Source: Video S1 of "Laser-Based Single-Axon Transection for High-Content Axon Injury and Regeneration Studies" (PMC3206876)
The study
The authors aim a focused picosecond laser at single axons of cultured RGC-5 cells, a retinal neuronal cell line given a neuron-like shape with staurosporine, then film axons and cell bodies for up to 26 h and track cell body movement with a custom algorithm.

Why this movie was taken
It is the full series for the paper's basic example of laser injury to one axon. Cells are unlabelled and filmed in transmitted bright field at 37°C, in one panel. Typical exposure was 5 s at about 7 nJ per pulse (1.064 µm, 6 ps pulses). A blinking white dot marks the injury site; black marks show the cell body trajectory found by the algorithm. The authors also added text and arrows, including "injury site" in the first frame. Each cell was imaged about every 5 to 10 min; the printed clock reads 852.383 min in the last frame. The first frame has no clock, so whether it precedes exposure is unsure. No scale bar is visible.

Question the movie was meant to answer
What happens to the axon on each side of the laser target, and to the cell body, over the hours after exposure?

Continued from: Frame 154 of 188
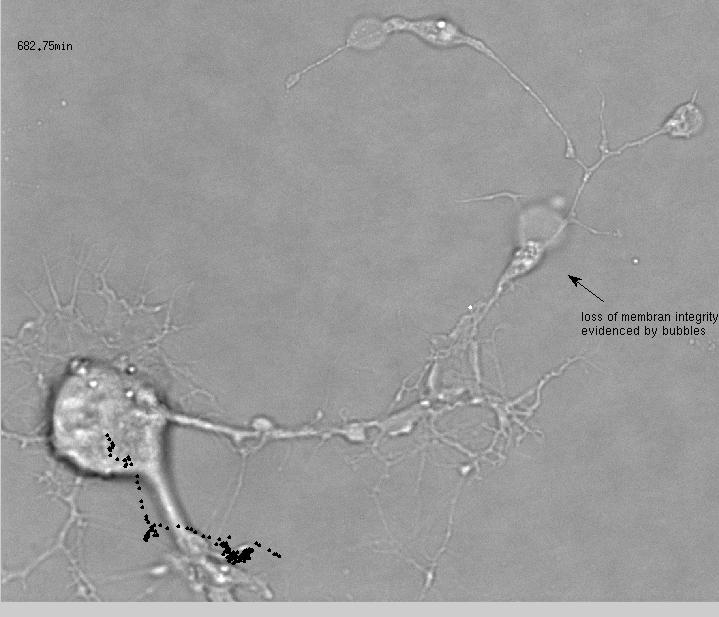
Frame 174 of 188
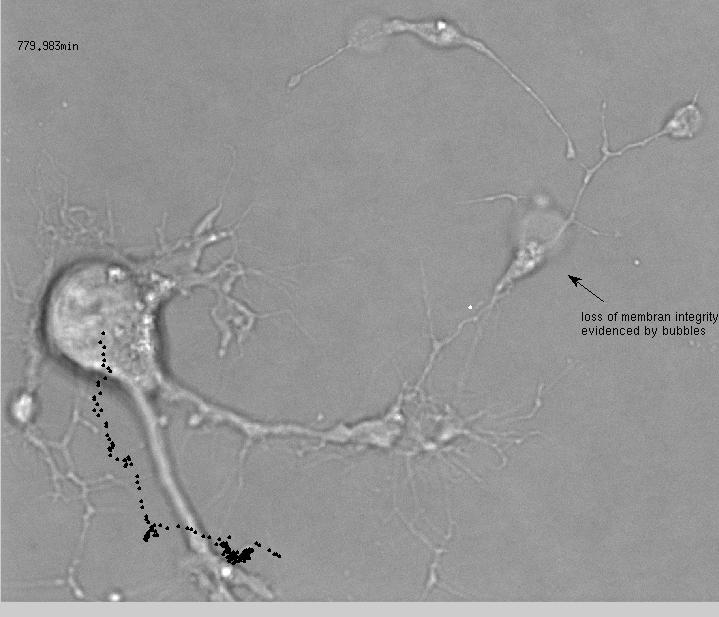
The large cell keeps migrating, advancing steadily until about 765 min and then faster, while its rear stays anchored by a lengthening, taut stalk. Its front is reorganizing: bright vesicles line up on the side facing the injury from about 697 min, and a thick forked protrusion grows there by 765 min and branches further. Actin-driven spreading, with adhesion pulling the body forward, would explain this; the vesicles could supply membrane, but their alignment may simply reflect crowding. A smooth concave edge between protrusion and arm suggests tension between anchors.

The mesh withdraws its open loops and gathers into a compact tuft with radiating fibres. The multiple cords to the isolated shaft consolidate into one thin, continuous strand through the mark, with a node where a straight side fibre appears by about 740 min and then thickens. The fibre arrives too abruptly to call outgrowth with confidence; the strand could be a reconnection or a membrane tether.

On the isolated side, the thread joining the long curved neurite to the junction thins, turns patchy and is broken by 780 min, leaving a bulbous tip and a short spike. Degeneration or tension could sever it. The central body stays put, and its smaller bulge reappears elsewhere on the dome, consistent with a changing bleb rather than demonstrated leakage.

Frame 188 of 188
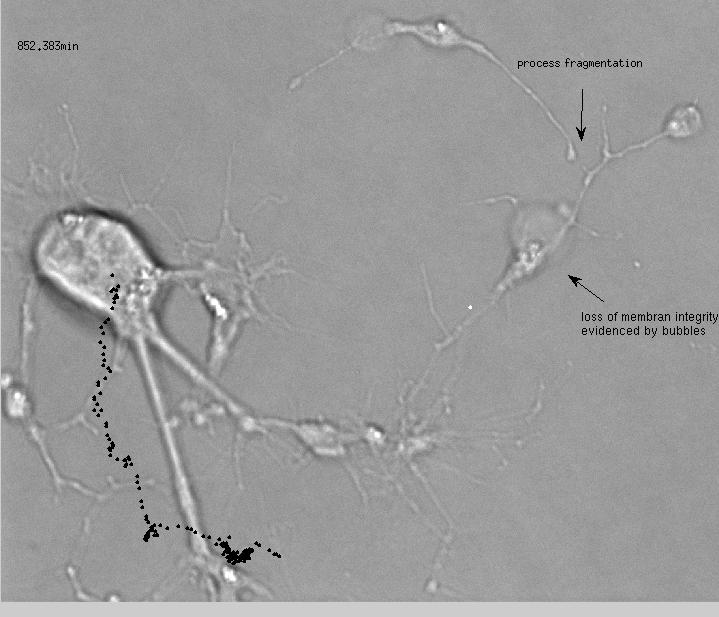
The large cell keeps migrating, then slows and leans between its anchors. Its body advances until about 810 min before the tracking points crowd together. Meanwhile the rear stalk and the arm to the mesh converge on one narrow neck and straighten, as expected under tension. From about 805 min a cluster of bright vesicles leaves the body, passes along the forked protrusion and settles in a side branch as its base thins. Motor transport is likely, though cytoplasmic flow could help. The mesh stays compact, with swellings gathering in the adjoining arm.

The single strand from the isolated shaft through the injury mark to the mesh holds, with its node and side fibre, through 848 min; its fainter look in the last frame comes with a general blur. The cut side is thus still bridged at the end, but transport or shared cytoplasm is not shown, so a repaired axon and a thin tether look alike. The central body keeps its granules and dome, while the smaller bulge shifts and shrinks, again like a bleb.

The authors' "process fragmentation" marks the gap between the long curved neurite's bulbous tip and the junction. It has not closed or visibly widened since 780 min. The upper bodies barely move and the small one is now a faint, swollen outline, so this isolated arbor is probably degenerating slowly, though its death is unproven.

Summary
A staurosporine-treated RGC-5 cell, large and flat, probably owns the targeted axon; the small oval bodies beyond the mark are most likely swellings of that axon and its branches, cut off from the nucleus. At clock zero the process already tapers at the mark, with strands continuing toward the large cell. By about 47 min a continuous shaft runs past the mark. The central body shifts toward the injury until about 155 min, holds, draws back from about 190 to 315 min, then stays put. It bulges from about 278 min; short spurs at the injury appear at about 330 min and vanish after 353 min.

The large cell contracts from about 390 min and drags the knob at the injury toward itself. Its lamella opens from about 423 min, and by 541 min it is a compact body held between processes. From about 588 min it migrates behind a branching front, trailing a taut stalk, until it slows after about 810 min. By the end one thin strand bridges the mark, the small upper body is swollen and pale, and the long curved neurite has broken from its junction by 780 min.

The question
Partly answered. On the nucleus side, strands persist, bundle, form a mesh and condense to a tuft (frames 12, 101, 124, 174); the soma is still for hours, then contracts and migrates, as the tracking shows (94–188). On the isolated side, the shaft tapers, refills or survives, thins and sends out transient branches (12, 36, 84); swellings move, round and bleb (60, 94, 124), and one branch disconnects (174). The authors call this retraction, loss of membrane integrity and fragmentation, but no leakage is shown. A single strand crosses the mark at the end (174–188), so repair is possible but unproven. Which bodies lack a nucleus is inferred, not stained. One series without an uninjured control, and with an unclocked first frame, cannot establish cause.

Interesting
1. The large cell switches from flat and ruffling to compact and migratory within hours (96–188). Contractility may have overcome adhesion. The change is clear; the delay leaves its link to the laser uncertain, although another recording of this study also shows an injured cell moving away from the injury. Image myosin and focal adhesions, with sham exposure and delayed myosin inhibition.

2. Pale, rounded bulges arise on the central body and later on the small upper body, and the body beyond the junction becomes lobed, while the large cell shows none. Loss of volume control in axon cut off from its soma would explain this; drug or imaging stress could add. I am moderately confident. Combine a nuclear stain, membrane-impermeant dye and annexin V with unexposed dishes.

3. From about 395 min the knob moves some half a body length toward the contracting large cell while the central body stays still. The strands therefore probably transmit force, yet shared cytoplasm is unknown. I favour a mechanical tether, with low confidence. Fill the large cell with a diffusible dye and photobleach beyond the mark to test reconnection.

